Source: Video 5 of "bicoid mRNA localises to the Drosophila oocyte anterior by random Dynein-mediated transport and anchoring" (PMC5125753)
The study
The authors use live imaging, photobleaching, photo-conversion and super-resolution microscopy to investigate how bicoid mRNA comes to be at the anterior of the oocyte at stage 9 of oogenesis. They compare it with other localised mRNAs, including hts.

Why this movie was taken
To follow only the hts mRNA already at the anterior. A living, otherwise wild-type stage 9 oocyte expresses hts mRNA carrying MS2 stem-loops, bound by the MS2 coat protein fused to the photo-convertible protein Dendra2 (hts*Dendra2). A small region at the oocyte anterior is photo-converted. Left panel: unconverted hts*Dendra2 in green, converted in red. Right panel: converted signal alone, in white. Some signal in either channel may be nonspecific (unbound coat protein or autofluorescence). Confocal images; the printed clock runs from -1 min (before conversion) to 55 min, with frames every 5 min after conversion. Scale bar 50 µm.

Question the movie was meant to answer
What happens over about an hour to the amount and position of the hts mRNA signal converted at the anterior?

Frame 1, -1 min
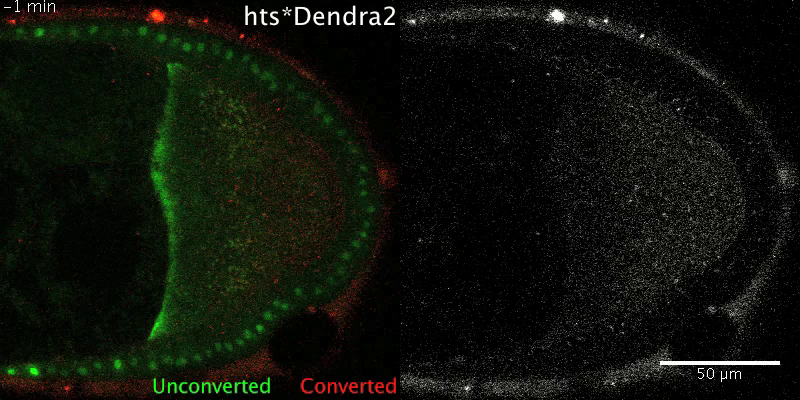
The stage 9 oocyte has already concentrated hts mRNA along its anterior margin, where unconverted hts\*Dendra2 forms a nearly continuous band against the nurse cells. A weaker signal through the ooplasm may include RNA in transit, but also unbound coat protein. From other work, the nurse cells transcribe hts and pass it through ring canals into the oocyte. There, Dynein carries localised RNAs toward microtubule minus ends, which at stage 9 are enriched along the anterior and lateral cortex.

A standing band like this does not reveal how it is maintained. The RNA could be anchored or otherwise retained, or it could keep leaving or decaying while new RNA replaces it. Photo-conversion of Dendra2 is irreversible, so it marks RNA present at one moment and separates its fate from later arrivals, provided the coat protein stays bound.

No converted pool exists yet, as the anterior margin is dark in the converted channel. The diffuse haze in the posterior ooplasm is probably yolk autofluorescence, and the signal in the sheath outside the follicular epithelium is likewise background, since both precede conversion. The follicle cell nuclei glow in the unconverted channel, probably because they accumulate unbound coat protein, so not every Dendra2 signal here reports hts.

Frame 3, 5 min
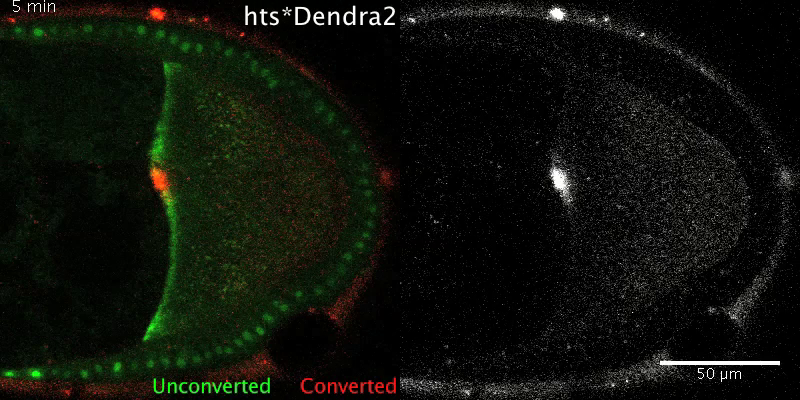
The conversion has tagged a cohort of hts mRNA at the middle of the oocyte's anterior margin, and five minutes later most of that cohort appears to be still there. The converted hts\*Dendra2 forms a compact cortical patch at 0 min and stays bright at 5 min, while its flanks remain largely unconverted. Free coat protein should diffuse across the oocyte within minutes, so the persistent patch probably reports coat protein bound to RNA that is itself retained or rapidly recaptured.

The patch now trails somewhat further along one side of the margin, where converted and unconverted signals overlap. Some RNA may be moving locally along the cortex, but the margin also shifts slightly, so a change of shape or focus could contribute.

No converted signal rises above the pre-existing haze in the ooplasm. That rules out rapid wholesale release, but not slow loss: the patch centre looks saturated, and dispersed RNA would be too dilute to see. Five minutes cannot yet separate stable anchoring from gradual turnover.

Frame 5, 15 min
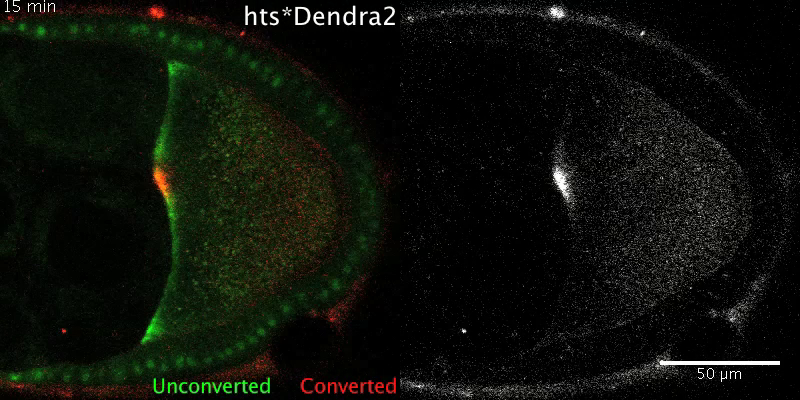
The anterior cortex still holds much of the tagged hts cohort at 15 min, but the patch is changing: it has narrowed and spread into a tapered streak along the margin, with faint converted signal now on both flanks. This looks like slow lateral redistribution, probably RNA being released and recaptured nearby, or cortical material shifting with its RNA attached.

Unconverted hts\*Dendra2 now overlaps the converted patch more, turning its core from nearly pure converted signal to a mixture. That fits new or neighbouring RNA joining the site while some tagged RNA leaves, though coat-protein exchange on the RNA would look the same. The patch remains bright enough that its loss cannot be quantified by eye.

The ooplasmic haze is stronger, but mainly in granular, yolk-rich ooplasm and in both channels. Nurse cell outlines and follicle nuclei change too, so a focal shift through yolk explains it better than a wave of released hts.

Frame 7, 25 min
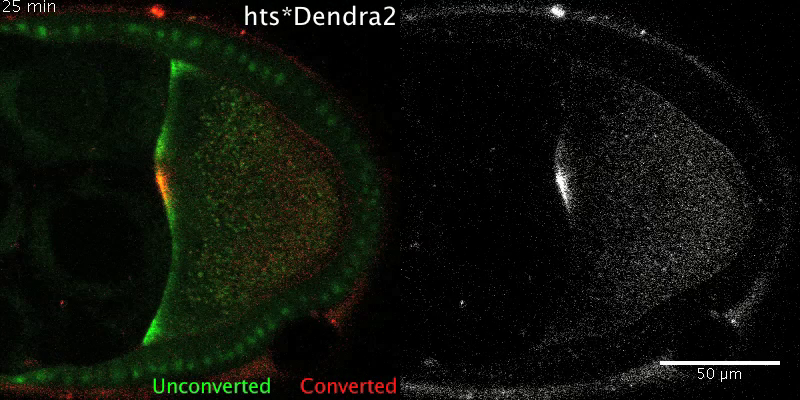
The anterior cortex keeps holding a large part of the tagged hts cohort, which is still centred near the conversion site at 25 min. The converted patch becomes slimmer and its core less massive, while the faint extensions on either side look better defined, gradually through 20 and 25 min. The core has lost about a third of its signal since conversion, but the margin as a whole only about an eighth, so much of the core's loss so far is accounted for by tagged RNA thinning out along the margin. Short release-and-recapture steps could do this, as could movement of the cortex itself, and a focal shift could sharpen the streak.

The spread stays within the thin cortical layer: no converted plume enters the adjacent ooplasm, as free diffusion from the patch would produce. That favours strong retention or quick local recapture, though sparse escaping RNA would still be invisible.

Unconverted hts\*Dendra2 has partly refilled the patch by 20 min and hardly rises further by 25 min, consistent with mixing or new arrival that is already slowing. The ooplasmic haze stays at the level it reached by 15 min instead of climbing, which supports the yolk and focus interpretation. Some slow loss remains possible, because the core was saturated at the start.

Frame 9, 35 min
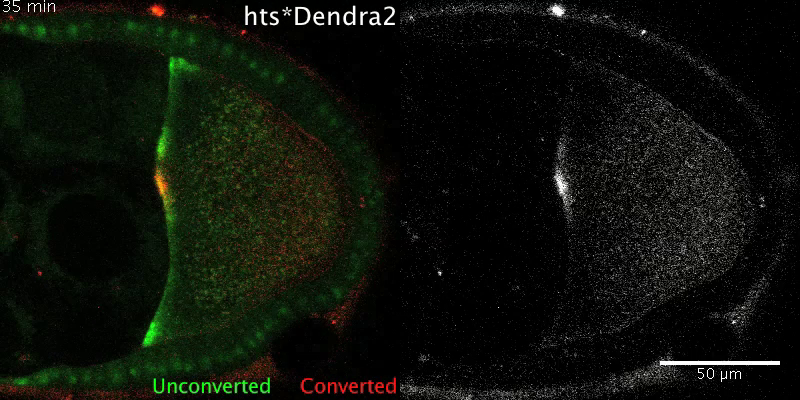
The anterior cortex is now holding visibly less of the tagged hts cohort at the conversion site. Through 30 and 35 min the converted core becomes shorter and less intense, while fainter signal still trails along the margin to both sides. Lateral spreading alone could thin the core, but the flanks do not brighten conspicuously, so some RNA is probably also leaving the cortex or being degraded. This strengthens the case for slow loss, although most of what remains is still centred where it was tagged.

The unconverted hts\*Dendra2 stays strong at the anterior corners and along parts of the margin, so the oocyte has not lost its anterior enrichment as a whole. The focal plane has shifted somewhat, since a nurse cell nucleus is now more sharply outlined. That, or bleaching of converted Dendra2, could exaggerate the decline.

No converted plume enters the ooplasm beside the patch. Escaping RNA, if present, must be dilute or recaptured along the cortex.

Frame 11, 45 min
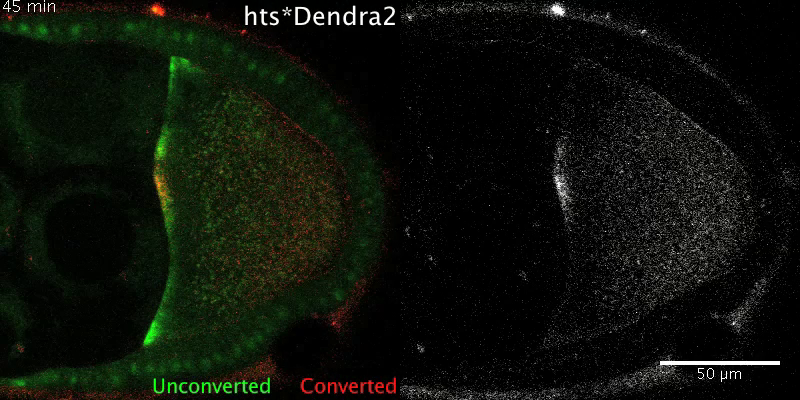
The anterior cortex keeps losing its tagged hts cohort: the converted core dims stepwise through 40 and 45 min, leaving a thin, patchy streak with a modest brighter core that holds less than half the signal it had at conversion. The streak still lies across the conversion site, and its flanks have gained little or nothing since 35 min, so they cannot account for what the core lost in this interval. Spreading along the margin therefore seems only part of the explanation, and some RNA is probably also detaching or decaying, over tens of minutes. Accumulated bleaching of converted Dendra2 or drift in focus could contribute to the dimming, although the converted-channel haze over the yolk does not fade.

Unconverted hts\*Dendra2 overlaps the streak but does not increase there through this interval. The site looks more mixed because converted signal is falling, not because more unconverted RNA is visibly arriving. If new RNA is replacing departing RNA here, it no longer outpaces loss, or bleaching hides its gain. Unconverted signal beside the site and at the anterior corners remains strong, so the anterior enrichment as a whole persists.

Any released RNA remains undetectable in the adjacent ooplasm, so these frames do not show where it goes.

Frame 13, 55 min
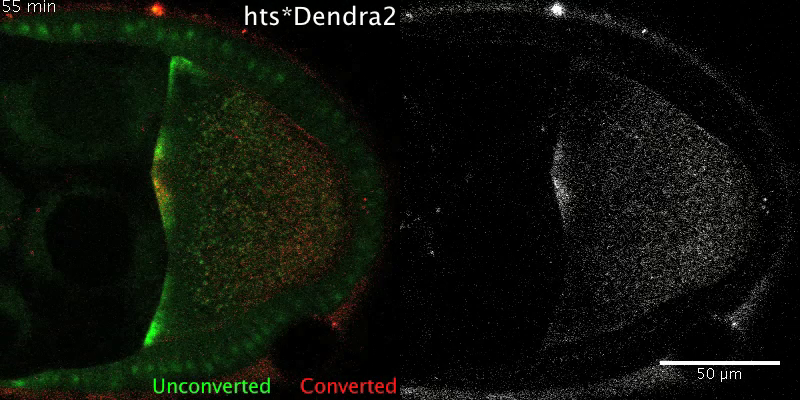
The anterior cortex still holds a remnant of the tagged hts cohort at 55 min, centred on the conversion site. The converted core changes little between 45 and 50 min, then looks weaker and more diffuse at 55 min. This uneven dimming, and the sharper bend of the margin here, mean focus and cortical movement may contribute to the last step.

Over the hour, tagged RNA has declined slowly and spread mostly locally. About a third of the converted signal remains in the core and somewhat over half along the neighbouring margin, both probably overestimates because the patch was saturated at the start. Free coat protein would have dispersed much sooner, so cortical retention is substantial, though apparently incomplete. No converted signal accumulates at the anterior corners, where unconverted hts\*Dendra2 remains strong, so departing RNA did not visibly gather there.

Unconverted signal still overlaps the remnant but has not risen as the tagged signal fell. One-for-one replacement is therefore not visible here in these late frames; the site is probably losing hts overall, unless bleaching or focus lowers both signals. Without a bleaching control, the movie cannot separate RNA release or decay from photobleaching or coat-protein exchange.

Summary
The stage 9 oocyte maintains an anterior hts mRNA band. From other work, RNA arriving from nurse cells is moved by Dynein, but a steady band alone cannot distinguish anchoring from continual replacement. Before conversion (-1 min), hts\*Dendra2 lines the whole margin and no tagged cohort exists. Conversion then tags RNA at the middle of the margin. At 5 to 15 min this cohort remains bright and compact; free coat protein should have dispersed sooner. By 25 min it is slimmer, with faint tails along the cortex, as local release and recapture or cortical movement would produce. From 35 min the whole patch is clearly weaker, and by 45 min it is a thin streak with a modest brighter core. At 55 min a diffuse remnant is still centred on the conversion site. Unconverted hts\*Dendra2 partly refills the site within about 20 min, then stops rising, while both corners stay strong. No plume enters the ooplasm, so the cortex retains hts substantially, probably with slow loss and some early exchange or mixing.

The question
The movie answers this partly. It is clear about position: compared with no patch at -1 min, the converted signal at 15, 25, 45 and 55 min stays on the anterior cortex around the tagged site, spreading modestly along the margin. The amount falls gradually. The core dims throughout, to about two thirds of its 0 min signal at 25 min and one third at 55 min. Signal summed along the neighbouring margin falls less, to nearly nine tenths and then somewhat over half, so local spreading explains much of the early core loss but little of the later loss. This argues against rapid turnover of all the anterior RNA and fits substantial anchoring or efficient local recapture. The true fraction retained is uncertain: early saturation makes these values overestimates, whereas bleaching would make them underestimates, and focus and margin shape change. Loss of RNA cannot be separated from coat-protein exchange. In the paper's matching bcd\*Dendra2 movie, measured the same way, about 60% of the core signal and 70% of the margin signal remain, so hts may be held less tightly, but this compares only one oocyte of each.

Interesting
First, unconverted hts\*Dendra2 stays concentrated at the anterior corners and beside the patch, while the stretches of margin between the patch and both corners thin to roughly half or two thirds of their starting signal. At one corner it bends onto the lateral cortex, clearly by 25 min. Corners may capture or retain RNA better; modelling places the highest microtubule density there (PMC4580948). Confidence is moderate for the pattern and low for the cause, since the focal plane shifts. Converting a corner and the middle in the same oocyte, with z-stacks, would test this.

Second, a yolk-poor zone separates the anterior cortex from granular ooplasm more clearly from 15 min than at -1 min. Cytoskeleton or streaming may exclude yolk there, but a focal shift between 10 and 15 min is more likely, because yolk, nurse cells and follicle nuclei all change at that step. Volume imaging with yolk, actin and microtubule markers would tell.

Third, most follicle cell nuclei dim in the unconverted channel, mainly in that same step between 10 and 15 min, and only slightly afterwards around the posterior. That timing fits a focal change better than steady bleaching, with reduced nuclear coat protein a weaker possibility. The nuclei are therefore a poor bleaching control for the apparent hts loss; z-stacks at different imaging intervals, with converted Dendra2 calibrated separately, would be needed.

